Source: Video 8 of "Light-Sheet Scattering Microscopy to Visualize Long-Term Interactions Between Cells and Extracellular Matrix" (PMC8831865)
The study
The authors test light-sheet scattering microscopy (LSSM), which forms an image from laser light scattered elastically by a sample without any label, as a way to film collagen matrices in 3D. They combine it with ordinary light-sheet fluorescence to follow living cells inside the matrix.

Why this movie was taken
It is one of the examples applying the method to migrating immune cells. Primary human CD8+ T cells, isolated from healthy donor blood, were transfected with pMax-mCherry and embedded in unlabelled bovine collagen (4 mg/ml). Red is mCherry fluorescence and marks the T cell; grey/white is the scattering signal, which shows the collagen and can also show cells. Single panel, one optical slice from a stack of 70 planes 1.5 µm apart, so a cell can leave the plane. Filmed with a 20× objective at 37 °C, one stack per minute for 1.5 h (90 frames). The caption gives a 20 µm scale bar, but none is evident in the frames supplied; no clock is printed.

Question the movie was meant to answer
How does a CD8+ T cell move within a collagen matrix, and how do the cell and the matrix around it relate to each other over time?

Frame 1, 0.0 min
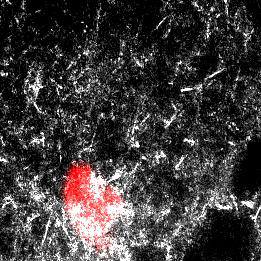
A cytotoxic CD8+ T cell sits inside a three-dimensional mesh of collagen I fibrils, a simple stand-in for the connective tissue these cells search for infected or cancerous targets. In other matrices, T cells crawl in an amoeboid way: actin polymerisation pushes out the front, myosin II squeezes the rear, and the cell slips through existing pores with weak adhesion and little need for proteolysis. The nucleus, the stiffest part, usually limits which gaps it can pass. The experiment asks whether this cell follows gaps and fibres, and whether it pulls, pushes or permanently rearranges them.

At the start the cell is already elongated rather than round, which suggests it is polarised, though one frame cannot give its direction. Soluble mCherry fills a smooth, blunt end that scatters little, while the broader remainder scatters strongly, probably from organelles and granules, with some collagen pressed against it. Fine fibrils lie just beyond the blunt end, and a thick bundle meets the cell's flank. The network is uneven: short bright bundles cross a fine mesh, and large scatter-poor areas away from the cell are probably collagen-free spaces, possible low-resistance routes.

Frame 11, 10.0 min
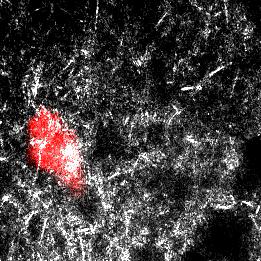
The T cell is crawling, with its blunt, mCherry-rich end leading, so the direction left open at the start is now clear. It advances by over half a body length in ten minutes, but unevenly. It first narrows and moves forward, then from about 5 to 8 min the rear barely moves while the front extends a short lobe to one side, withdraws it and extends another on the opposite side. By 10 min the front has surged toward a dense fibre cluster and the rear has followed as a tapered tail. This fits amoeboid probing: actin-driven lobes probably test neighbouring gaps before actomyosin contraction brings the body through.

The thick bundle against the flank stays almost in place as the cell slides past and loses contact, arguing against strong, lasting pulling on that bundle. A scatter-poor gap now lies just behind the tail, where the cell had been. It may be a channel the cell opened or a pre-existing pore; one plane cannot decide.

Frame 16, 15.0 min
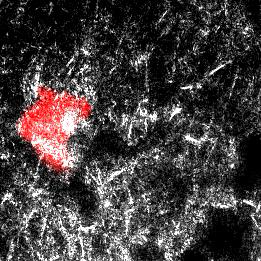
The T cell's forward advance slows at the dense fibre cluster, and it broadens its front into several competing lobes. The front gains most of its ground by 12 min, then creeps on while mCherry-filled cytoplasm spreads to both flanks. By 15 min one lobe lies beside the cluster and another reaches away from it, suggesting that the cell is testing ways round an obstacle. The tail lags at first, then draws in mainly between 12 and 14 min, consistent with delayed actomyosin contraction.

The flank between the new lobe and the tail is now concave, with collagen beside it, so the cell may be bending around fibres. The strongest scattering patch also lies farther forward, as if dense contents are following, although a change in optical plane could contribute.

The scatter-poor gap lengthens along the vacated path, favouring a track left by the cell, while fibres alongside remain nearly fixed. Fibrils look denser around the leading lobes, perhaps from local pushing.

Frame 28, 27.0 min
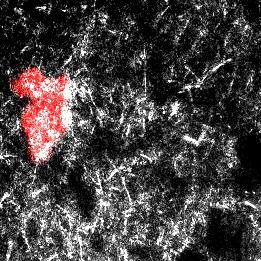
The T cell has largely stalled at the dense fibre cluster and is switching between lobes; its front gains only about a fifth of a body length in 12 min. It abandons the lobe beyond the concave flank by 17 min and briefly sharpens the opposite one, then draws that in as a narrow finger enters the cluster at 19–21 min. From 22 min the front is forked, and one branch swells beyond a waist while the other shrinks and regrows. Cytoplasm has probably passed a narrow gap that the nucleus has not, with the fork straddling an obstacle. The tail mainly swings sideways into line.

The bright flank patch appeared only when the cell arrived, but has since stayed fixed in the matrix, at the edge of the mCherry signal. It could be collagen compacted against the flank or dense contents held at a constriction; contents simply streaming forward now look less likely. The cluster's fibres fade where the swollen lobe sits, perhaps pushed aside. Fibres close to the cell rearrange more than distant ones, which favours a local effect of the cell, though slow plane drift may add to it. The gap along the old path persists, so it has not closed elastically.

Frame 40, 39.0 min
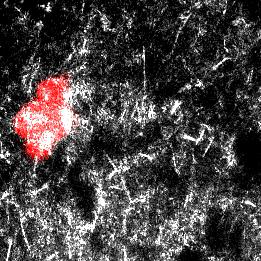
The T cell gives up its forked advance through the cluster and backs its cytoplasm out. Both branches hold until about 31 min, when one sends up a narrow spike that is gone a minute later. The swollen branch then shrinks, and by 39 min it has withdrawn, leaving one short lobe above a waist. Meanwhile the main body rounds and bulges on that flank, probably as contraction returns cytoplasm to it. It never passes the waist, consistent with the nucleus being held back.

The tail shortens until about 33 min against a thin scattering strand, then extends again. That strand already lay there at 10 min, so it is most likely a collagen fibre touching the tail rather than a retraction fibre drawn out by the cell. By 39 min the tail tip is blunt, mCherry-rich and scatter-poor, like the original front, so polarity may be starting to reverse.

Fibrils reappear where the swollen branch lay, suggesting elastic recoil, unlike the persistent gap behind. Fibres near the cell again shift more than distant ones, so the cell is probably the main cause, with some plane drift. The bright flank patch stays put, which leaves pressed collagen and held cell contents both possible.

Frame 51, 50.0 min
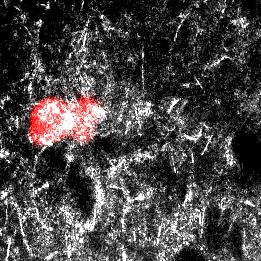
The T cell abandons the obstructed route and repolarises sideways, which corrects my suggestion that polarity was reversing toward the tail. As the old front lobe collapses into the body by 43 min, a new lobe grows from the flank, just beyond the bright scattering patch. It is pointed at 44–45 min, loses its tip at 46 min, then regrows blunt and broad by 48 min. Its mCherry signal is weak at first and strengthens at 49–50 min, consistent with cytoplasm filling a thin or partly out-of-plane protrusion.

The tail holds until about 45 min, then draws in at an increasing pace, so rear contraction again lags behind protrusion. The cell is now a dumbbell, its waist at the bright patch, which has barely moved. mCherry now surrounds the patch and is detectable within it, so dense contents crowded at a narrow pore look at least as likely as collagen pressed on the flank. The nucleus has probably not yet passed.

The retracted tail leaves a scatter-poor space. The fibre that touched the tail now curves round the edge of that space, so the cell may have bent it. The older gap also remains open.

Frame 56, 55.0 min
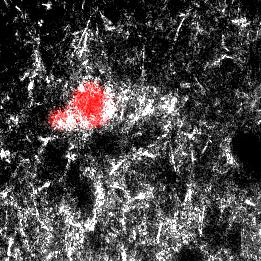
The T cell commits to its new sideways route, moving most of its in-plane volume through the waist. The new lobe expands forward at 52 min and by 54 min is a rounded, mCherry-rich bulb, while the old body shrinks to a short tail, fastest after 53 min. Rear contraction is probably driving contents forward. The bulb scatters little, so it could be swollen cytoplasm or the nucleus, which small free mCherry can enter. My assumption that the nucleus stayed behind the waist is therefore unproven. The cell's profile in this plane also shrinks by about a third, so part of it may have left the plane.

The bright patch holds its place as the cell slides past it and now lies inside the mCherry-filled tail, thinning by 55 min. It first appeared when the cell arrived, so it probably includes cell contents detained at the waist, with squeezed collagen still possible. A new scattering crescent forms along the bulb's leading side. It may be collagen being compressed or dense contents gathering there.

The rear leaves the curved fibre behind with little displacement, arguing against a strong tether, and the space it vacated is scatter-poor, extending the cell's track.

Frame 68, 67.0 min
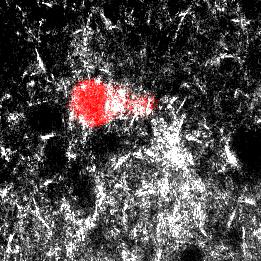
The T cell pulls in its old tail by about 59 min, then extends a new protrusion along its leading side while the rounded bulb stays almost fixed. The lobe reaches beyond the former scattering crescent by 61 min and lengthens most between 63 and 65 min, finally extending about one bulb width. Its mCherry strengthens by 67 min, consistent with cytoplasm filling it. The bulb may hold the nucleus, with dense organelles ahead of it: in dense gels, dendritic cells more often put the centrosome before the nucleus (PMC12307229).

The bright patch largely disappears with the tail, and the crescent now lies within the mCherry outline, so both were probably at least partly cell contents. Where the old body stood, a round pocket is left almost free of scattering. That spot held ordinary fine fibrils before the cell arrived, so the cell probably pushed them out, although slow plane drift could add to this.

Ahead, a granular, mCherry-negative mass elongates, bends and shifts away from 57 to 67 min. It is probably an untransfected cell crawling, since nearby fibres move little. The labelled lobe enters space this mass has left, perhaps using its path, but guidance is unproven.

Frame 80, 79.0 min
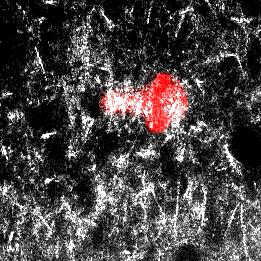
The T cell finally moves its body into the sideways protrusion, after a failed first attempt. The lobe holds until 71 min, loses ground at 72–73 min, then re-extends by 75 min. The rear bulb shrinks slightly by 77 min and empties into a short tail by 79 min as the front swells. This stall followed by a rapid transfer fits actomyosin contraction driving contents through the neck, perhaps with the nucleus. The rear advances over a quarter of the cell's length, mostly in the last two minutes, leaving a small scatter-poor pocket where the bulb had rested.

The new front sends mCherry-rich lobes to both flanks, probably probing again. Scattering reappears along its leading side, supporting dense contents carried with the cell, but the bright neck, which has not moved since the bulb formed, could still include collagen.

The unlabelled mass moves steadily away and leaves a scatter-poor channel by 73 min, strengthening its identification as a migrating cell. Fibrils were sparse but present there before it passed, so it probably widened a weak spot. By 79 min one of the T cell's lobes pokes into the near end of this channel, so the cell is testing the track without having committed to it.

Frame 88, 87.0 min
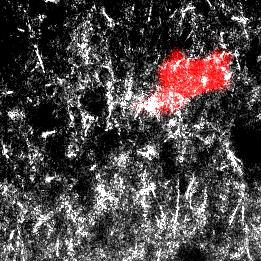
The T cell resolves its two-lobed front by keeping one arm and withdrawing the other, then makes its fastest sustained advance in some time. The losing lobe, the one at the mouth of the other cell's channel, is drawn in by 80 min, while the opposite one elongates obliquely, mostly by 82 min, as a blunt, mCherry-rich, scatter-poor protrusion. It slows near a bent fibre and broadens from 84 min as the rear body shrinks, consistent with contraction driving contents forward, perhaps including the nucleus. A hooked lobe at 86 min is gone a minute later, replaced by one beside the fibre, so probing resumes.

The rear follows steadily rather than in a late snap. Its strong scattering travels with it, so the bright neck I thought might include fixed collagen was mainly cell contents, probably organelles packed in a uropod-like tail, as in other migrating T cells.

The pocket where the bulb rested is now almost empty, although fibrils filled it before the cell came. By contrast, strands cross the space of the narrow neck, which has not stayed open. The bent fibre's near arm is lost beside the front, perhaps pushed. Trying the ready-made channel and leaving it argues that an open track alone does not steer this cell.

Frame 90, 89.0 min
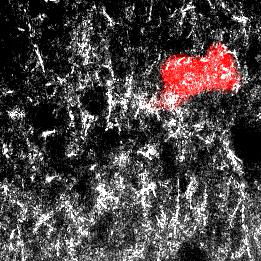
The T cell keeps probing at its front and starts emptying its tail, so migration is still under way as the movie ends. A small flank protrusion sharpens into a spike at 88 min and is gone by 89 min, while the lobe nearer the front extends and widens, another case of one lobe persisting as another is lost. The leading edge gains little ground. A fibre now curves closely round it, so the cell may be bending collagen or fitting against it.

The tail thins mainly after 88 min, and its brightest scattering shifts toward the cell body, consistent with rear contraction carrying organelles forward. Some scattering stays behind, almost free of mCherry, so the tail signal probably included adjacent collagen as well as cell contents.

Fibres farther away barely move. Over the whole movie, the cell mostly advances by trial protrusions and delayed rear retraction. It leaves lasting pockets where its bulky body rested rather than remodelling the wider matrix. Two of these pockets held fibrils before it came, so it most likely displaced them, with plane drift the main caveat. The first path, whose earlier state was not filmed, is slowly filling in again.

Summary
The CD8+ T cell migrates through collagen by repeated shape change: it extends trial lobes, keeps one, fills it with cytoplasm, and draws in its rear later. Actin-driven protrusion and myosin II contraction probably power this, as in other amoeboid T cells, but neither was labelled. The cell first crawled with its blunt, mCherry-rich end leading (0–12 min), then slowed and broadened at a dense fibre cluster (12–15 min). It stayed there, switching lobes and forking, until about 31 min, and by 39 min had withdrawn its most advanced branch. By 43 min it had repolarised sideways, and most of its in-plane volume passed a waist by 55 min. It extended again at 59–67 min, lost ground at 72–73 min, and emptied its rear bulb forward at 77–79 min. It then chose one of two front lobes (80–82 min), advanced obliquely, and was still probing and thinning its tail at 89 min. Fibres close to the cell shifted more than distant ones, while much of the network kept its layout.

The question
The movie answers this partly. It clearly shows intermittent, exploratory movement with competing lobes and often delayed rear retraction (15, 27, 50, 79 and 89 min), including a change of direction after a stall at dense collagen (27–50 min). It also shows that the cell leaves pockets in the matrix. Where the body stood (empty from about 58 min) and where the bulb rested (from about 80 min), fibrils present before the cell arrived were almost gone afterwards, and the pockets stayed empty to the end. This suggests that the cell displaces collagen where it is bulky, while the narrow neck did not leave an open space. The first path slowly filled in, its scattering more than doubling by 89 min. One slice that drifts slowly cannot prove that fibrils were pushed aside rather than out of the plane, and without a nuclear marker it cannot show what blocked the cell.

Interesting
First, the strongest scattering stays fixed in the matrix for long periods and then moves on: one patch lasted from 12 to 54 min and the next from about 55 to 79 min. Each appeared with the cell, and most of the signal left with it, so much is probably organelles held at a constriction, with some collagen. It lay ahead of the possible nucleus at 55–78 min and in the tail at 81–89 min. Dendritic cells in dense gels similarly carry organelles ahead of the nucleus (PMC12307229). Labelling the nucleus, mitochondria and lysosomes would test this.

Second, the cell abandoned the cluster and turned sideways rather than pushing through. The nucleus may gauge pore size and bias lobe choice; this is a guess here. Faster human CTL movement in collagen goes with greater nuclear deformation (PMC8416057). Nuclear imaging in gels of different pore size, with myosin II or cPLA2 inhibition, would test it.

Third, a probable unlabelled cell moved away from 57 min and left a scatter-poor channel. The T cell entered space it had vacated, put a lobe into the channel's mouth at 79 min, and withdrew it a minute later. An open track was therefore tested but not followed, so one cell may ease another's path without steering it. I am fairly confident it is a cell, but one encounter cannot show an effect. Labelling all cells and comparing tracks with chance encounters in 3D would test it.

